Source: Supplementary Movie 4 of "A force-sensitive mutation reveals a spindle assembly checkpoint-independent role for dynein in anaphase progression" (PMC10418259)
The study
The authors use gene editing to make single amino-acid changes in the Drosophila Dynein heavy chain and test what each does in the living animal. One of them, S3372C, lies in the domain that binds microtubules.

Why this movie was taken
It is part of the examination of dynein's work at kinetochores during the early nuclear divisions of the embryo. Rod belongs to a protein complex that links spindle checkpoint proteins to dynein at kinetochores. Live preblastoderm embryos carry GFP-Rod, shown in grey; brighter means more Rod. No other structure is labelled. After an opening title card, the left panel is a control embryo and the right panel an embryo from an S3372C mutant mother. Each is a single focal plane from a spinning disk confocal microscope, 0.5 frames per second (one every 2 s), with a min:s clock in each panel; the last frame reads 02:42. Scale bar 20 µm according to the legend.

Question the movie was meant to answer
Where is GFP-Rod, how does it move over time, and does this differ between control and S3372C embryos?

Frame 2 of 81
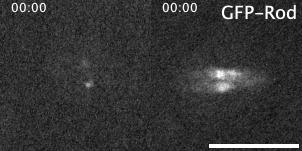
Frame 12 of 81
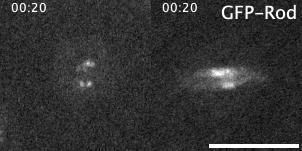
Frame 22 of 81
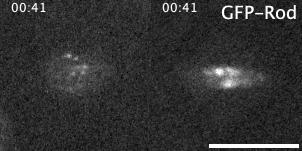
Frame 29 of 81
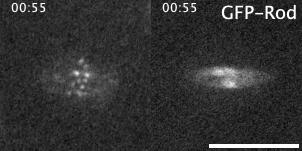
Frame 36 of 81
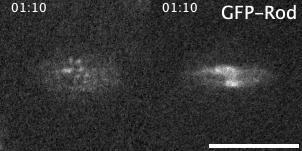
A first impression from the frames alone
S3372C nucleus stays metaphase-like while Rod is on the spindle as well as the kinetochores. Seen: the mutant nucleus keeps two Rod-rich mid-spindle clusters for the whole 02:42, with Rod haze toward both poles and no sister separation. The control goes from its first recorded spots to anaphase at about 01:53. Established: dynein carries RZZ off attached kinetochores along spindle microtubules. Inference: Rod reaching the spindle argues against a complete block of export, so the mutation may impair a different or more load-demanding dynein function that anaphase needs. Slow clearance or continued recruitment at faulty attachments would also fit. Only one nucleus per genotype is shown, and the two start at different stages.

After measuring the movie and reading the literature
Mutant dynein stalls division while still carrying Rod
In one filmed fly-embryo nucleus with a one-letter dynein change, chromosomes did not separate during 2 min 42 s although faint Rod signal still moved from the chromosomes toward the poles, which is a result the authors report and plot themselves in many embryos.

During metaphase, dynein helps silence the spindle checkpoint by carrying the Rod complex off kinetochores toward the poles. The first reader saw one S3372C nucleus stay metaphase-like while Rod lay along its spindle, and inferred that export is not wholly blocked and that another, perhaps load-demanding, dynein function fails.

What could not be tested comes first. The movie has one nucleus per genotype, no chromosome marker and no photobleaching, so the source of spindle Rod and the mechanism of arrest are not shown by it.

The observation holds. In the mutant, two Rod-rich rows are distinct in 78 of 80 frames, with no sister separation. In the control, sisters separate from about frame 55 to about 100 pixels apart. Mutant plate Rod is about 1.4-2 times the control's peak, while arm signal is similar. Mutant plate signal falls 9-29% depending on the measure, which bleaching or focus could explain. Faint mutant signal moves poleward in both arms over the whole film (z about 4-5, against -0.3 to 1.6 off the spindle). This is weaker with the plate excluded (4.2 and 2.2) and unconvincing in the first half alone. The test also missed control streaming, so I compare no speeds.

The arrest repeats in 3 of 3 other movies, one mutant spindle each, for up to 11 minutes while controls divide. Rod is not labelled in those.

The interpretation is supported by the authors' experiments rather than by this film. The paper says that Rod accumulates in the mutant yet streams more slowly (35 particles in 10 embryos against 44 in 11). It did the Mad2 test the reader proposed: most of 42 double-mutant spindles stay in metaphase, though telophase rises from 0.8% to 14.3%, so a minor checkpoint part remains. The journal version adds 57 of 60 films without progression and more metaphase in rod S3372C than in rod alone. Purified human mutant dynein moves normally unloaded but stalls at 2.9 rather than 4.3 pN. That this load defect blocks anaphase in the embryo is inferred. Tension, APC/C activation and physical sister separation all remain open.

One side point: the movie legend calls the bar 20 µm and Fig 7C calls a bar of the same relative size 10 µm. Speeds read from Fig 7D match the movie only at 10 µm. This is probably a legend slip, but it doubles any speed measured from the movie.

Verdict: real, soundly interpreted, and already the paper's central claim; nothing biological is new.

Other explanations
1. Stage mismatch or too short a film. For: panels start at different stages, 2:42 long. Against: 11:00 arrest in Movie 2; 57 of 60 fifteen-minute films without progression; >90% metaphase in fixed embryos. Under 3%.
2. Slow Rod clearance keeps the checkpoint on. For: slower streaming, Cyclin B persists, partial rise in telophase without Mad2. Against: most mad2 S3372C spindles still in metaphase; 72.6% metaphase in rod S3372C vs 28.8% in rod alone. About 10% as main cause.
3. Faulty attachment or tension keeps recruiting Rod. For: inter-kinetochore distance more variable (20 mutant pairs, Levene P = 0.001). Against: mean unchanged; bundle ends abut kinetochores (one example per genotype in Fig S5C). Number and orientation of attachments could not be resolved. About 25%, overlapping with the lead explanation.
4. Rod build-up is only a consequence of long arrest. For: Rod was not measured in dividing heterozygotes. Against: 10 of 23 S3372C/+ embryos have ectopic dynein at kinetochores without arrest, but that is dynein, not Rod. About 20%.
5. Spindle Rod is only blur or diffusion. For: weak directionality in frames 2-41. Against: opposite poleward motion in both arms over the whole film, still present with the plate excluded (z 4.2 and 2.2). About 5%.
6. Passive microtubule flux rather than dynein walking. Not tested. About 15%.

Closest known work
PMC10418259 (opened; the source): same movie, observation and inference, with counts.
PMC11215527 (opened; JCB 2024 version, nearest): same, plus Rod puncta quantified, 57/60 films without progression, colchicine test of mad2, rod S3372C double mutant. Nothing biological is left as new; only the scale-bar disagreement.
PMC6027351 (opened): maternal Spindly knock-down arrests fly cleavage divisions in metaphase. Same stage and pathway; loss of the adaptor rather than a dynein point mutant with residual export.
PMC4956306 (opened): LIC2 depletion in human cells gives metaphase arrest with Zw10, Mad1, Mad2 retained at kinetochores; differs because the checkpoint is held responsible.

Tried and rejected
The first velocity score gave undefined values and was replaced by a normalised lagged correlation. That test missed control streaming (z 1.0 and 1.2), so no mutant-versus-control speed comparison is drawn from this movie. Excluding the plate and splitting the film weakened the mutant result: the first half alone is not convincing. My earlier statement that mutant Rod shows no clear decline was too strong; plate signal falls 9-29% depending on the measure, confounded with bleaching and focus. Short excursions of bright Rod across the plate could not be assigned without a kinetochore marker. The bar conflict is probably a labelling slip, not biology.

